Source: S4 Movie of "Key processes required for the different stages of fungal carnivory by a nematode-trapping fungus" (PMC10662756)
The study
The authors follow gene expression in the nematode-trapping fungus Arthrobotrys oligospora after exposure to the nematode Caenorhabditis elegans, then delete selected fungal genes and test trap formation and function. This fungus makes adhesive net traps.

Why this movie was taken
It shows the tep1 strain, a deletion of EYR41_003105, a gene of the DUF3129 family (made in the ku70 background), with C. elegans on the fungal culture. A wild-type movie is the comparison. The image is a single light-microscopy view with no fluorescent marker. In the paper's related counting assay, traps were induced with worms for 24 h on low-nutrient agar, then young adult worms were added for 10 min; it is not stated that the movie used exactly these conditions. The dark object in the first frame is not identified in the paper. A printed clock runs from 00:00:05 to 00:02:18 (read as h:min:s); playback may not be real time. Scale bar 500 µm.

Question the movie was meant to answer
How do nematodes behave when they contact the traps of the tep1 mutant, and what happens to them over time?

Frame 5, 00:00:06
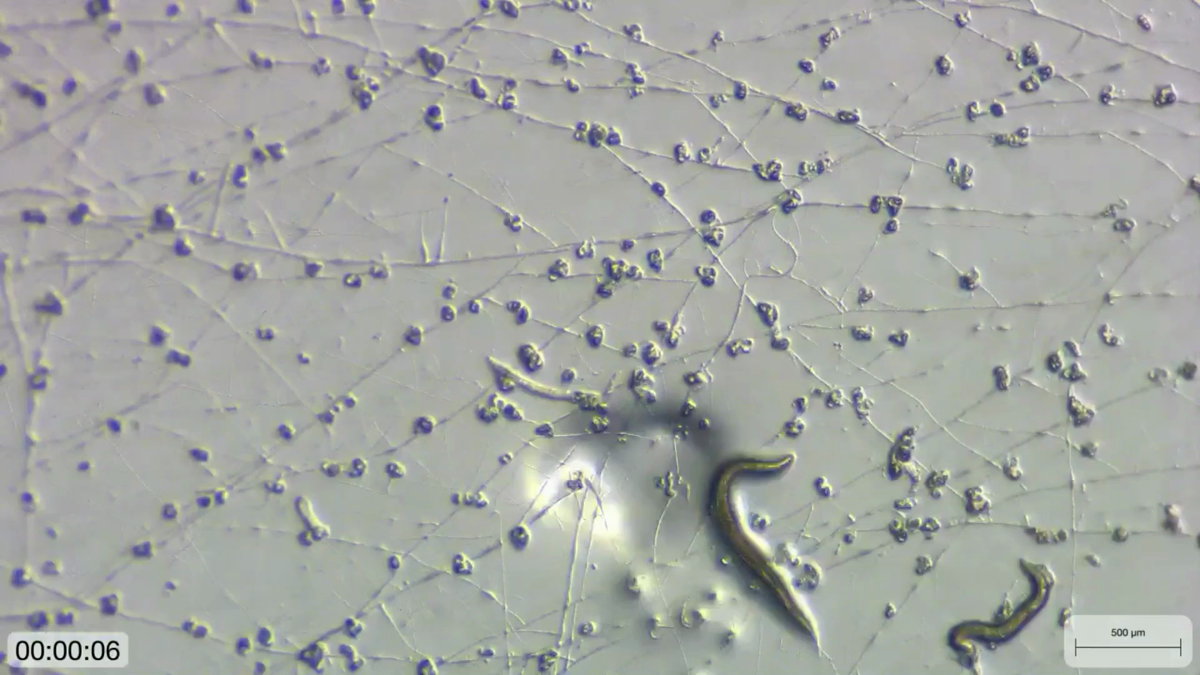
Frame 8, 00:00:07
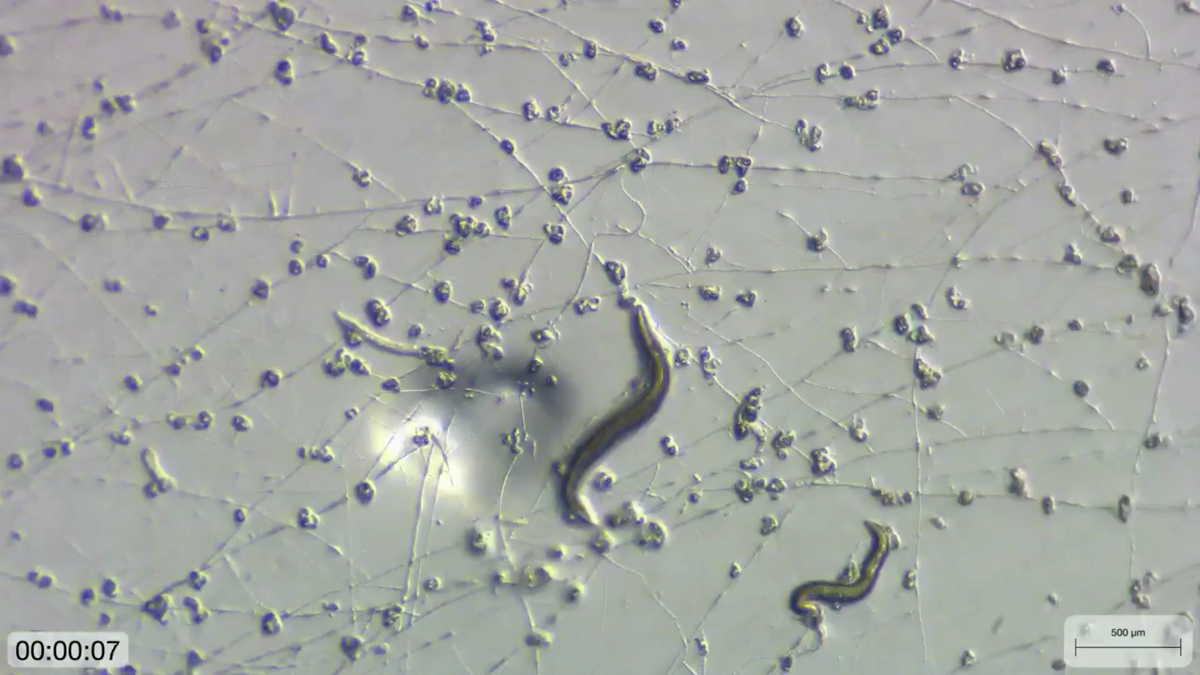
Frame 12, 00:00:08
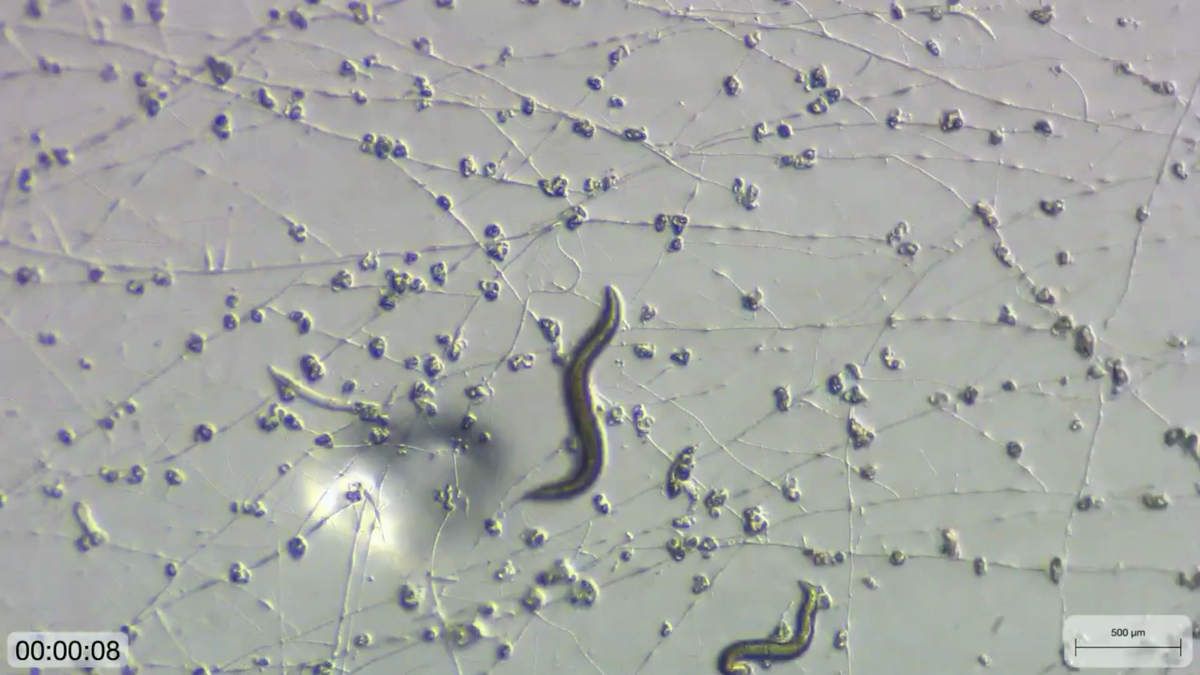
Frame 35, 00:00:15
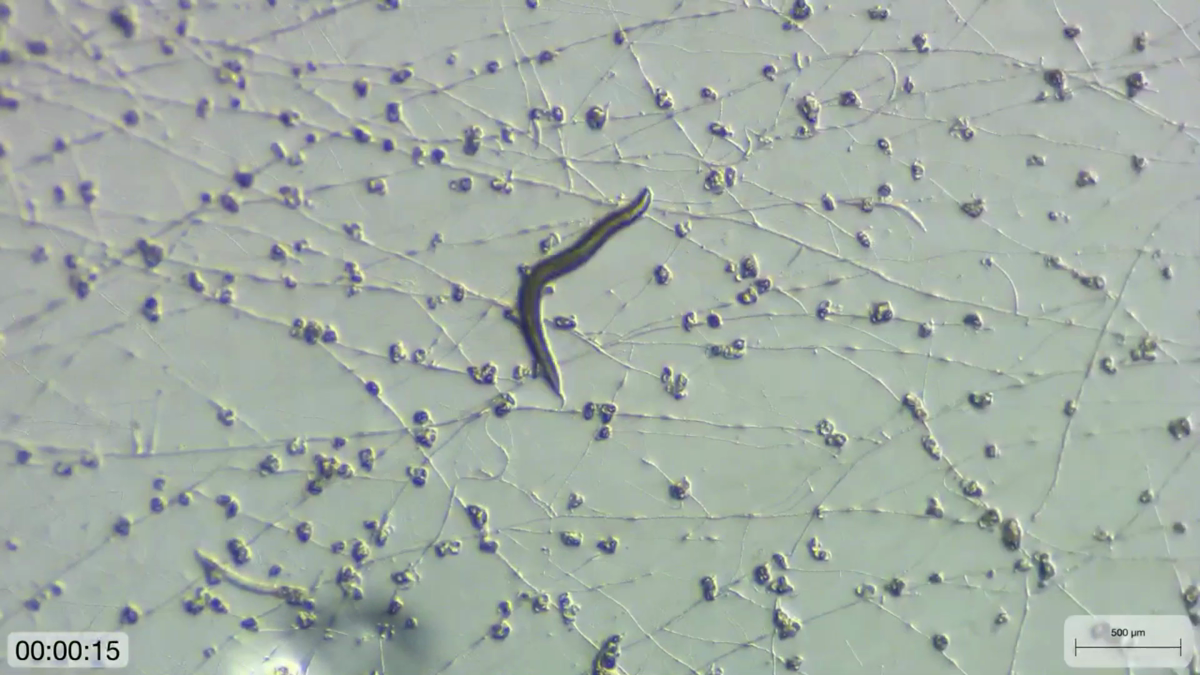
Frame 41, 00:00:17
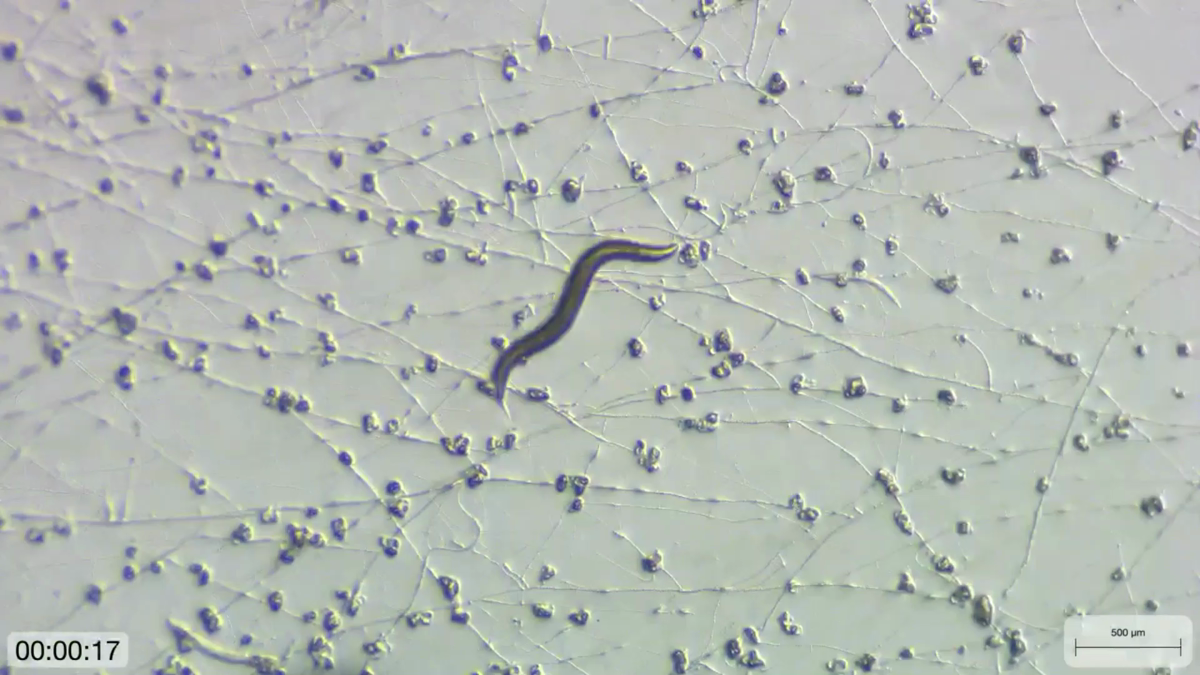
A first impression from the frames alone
Many successive trap contacts fail to hold the worm, with little visible load on the fungus. Seen: for about 95 clock seconds the adult passes many trap clusters. They move from head to flank to tail, and nearly all keep their place among the hyphae. No trap is seen breaking off. Known from other work: normal nets hold worms with an adhesive layer on the trap cells. Inference: the trap-cuticle bond is probably the step weakened in tep1, not trap formation or the trap's attachment to its hypha. Part of the dense-band crossing is hard to read because frames near clock 1:28 are corrupted.

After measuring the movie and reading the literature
Mutant traps stay put while a worm passes
On the tep1 mutant fungus, one worm crawled for about a minute and a half across the outlines of about 59 sticky traps, and nearly all the traps that could be checked stayed in place behind it, which fits the paper's own view that these traps have lost most of their grip.

What could not be tested comes first: adhesive force, the worm's height above the traps, and matched contacts on the ku70 parent or complemented strain. There is one tep1 worm.

Adhesive nets of Arthrobotrys oligospora normally hold a nematode at first touch. The first reader saw an adult on the tep1 deletion strain pass many nets without being held or moving them, and inferred that the trap-to-cuticle bond is the weakened step.

The behaviour is real. After allowing for repeated images and stage movement, the worm travelled about 21.6 mm, mostly at 200-316 um/s until about 1:30. Its outline crossed about 59 traps, usually for 2 s and at most 10 s. Of 58 well-registered trap points, 55 stayed within 14 um, against 77 of 78 untouched controls; 2 of the 3 exceptions were detection errors. Another 18 of 85 points could not be tested. In the dense band hidden by corrupt frames, all 5 traps that could be matched were still in place, and 4 of the 9 points had no traceable trap.

The wild-type worm is fixed near its head within about 5 s of release. From frame 245 its tail is also stuck to a trap, which is deformed but stays near its site. I first read this as a trap torn off and carried; closer crops showed that was wrong. On sso2, a secretion mutant, one worm also roams, over about 60 traps, so the escape is not specific to TEP1.

Three results limit the reading. 'Little visible load' is shown only as no lasting displacement, because my test for brief tugging failed its wild-type control. Traps the worm left also stayed in wild type, 10 of 10, so an unmoved trap alone does not separate strains; duration of hold does. And grip is not lost: from about 1:43 the tep1 worm is held near its tail to the end.

The source paper already reports the core: normal trap numbers, TEP1 on the trap surface, about 90% escape in 10 min with rescue, and a potential role in trap adhesion, citing this movie. A later paper repeats that TEP1 is crucial for trap adhesiveness and shows worm cuticle mutants that escape normal traps. Left as new are per-contact counts, trap positions after passage and the late hold, from one worm. Adhesion as the cause is inferred. The finding is confirmed, ordinary and already in the source paper.

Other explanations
1. The worm glides over or between traps without touching. About 10%. For: top view only. Against: snout and flank lie against clusters, and on a WT field of similar density (about 235 detections per frame against 145-228) the worm is held in seconds. Height not measured.
2. Fewer or malformed traps. About 3%. Against: S4 Fig and Fig 4G. Fine structure of the adhesive layer not examined.
3. Traps stick, tear off and ride on the worm. About 3%. Against: checks. Not excluded for the 18 untestable points and 4 band points, nor for the flank bumps.
4. ku70 background or one lucky worm. About 4%. Against: rescue by TEP1 in Fig 4H. This movie alone cannot exclude it.
5. Editing, repeated frames or panning. Rejected: positions were background-registered and timed in clock ticks.

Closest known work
PMC10662756 (source; opened): same strain, same movie, same conclusion; left over here are only per-contact counts, trap positions after passage and the late tail hold. PMC12237271 (opened): C. elegans nhr-66 mutants escape A. oligospora traps, screen mutants 'move freely across fungal traps'; same escape behaviour, but the defect is in the worm cuticle; it also says TEP1 has been shown to be crucial for trap adhesiveness. PMC8259722 (opened): disrupting two Gas1 genes in A. oligospora lowers conidiation, trap formation and pathogenicity; differs because trap formation itself drops. PMC4778117 (abstract only): AoMad1 is involved in adhesin production in A. oligospora.

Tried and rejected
My own first claim that a WT trap was torn off and carried by the tail: withdrawn. Close crops show the tail stuck from frame 245 to a deformed trap that stays near its original site; template matching could not follow it once covered.
First before/after test with global registration: rejected, controls moved as much as touched traps (68% against 69% within limits).
Short-tug test beside the worm: found nothing in tep1 or WT, although the WT worm visibly pulls on a trap; failed its positive control, so not used.
Before/after test in WT: 10 of 10 stay; it only sees traps the worm has left, so it does not separate strains.
sso2: 6 of 71 well-registered touched points were flagged as moved against 0 of 80 controls; not viewed one by one, so some real movement there is possible. In tep1, 3 of 58 against 1 of 78.
A check gave no output; the WT half of a check did not finish.

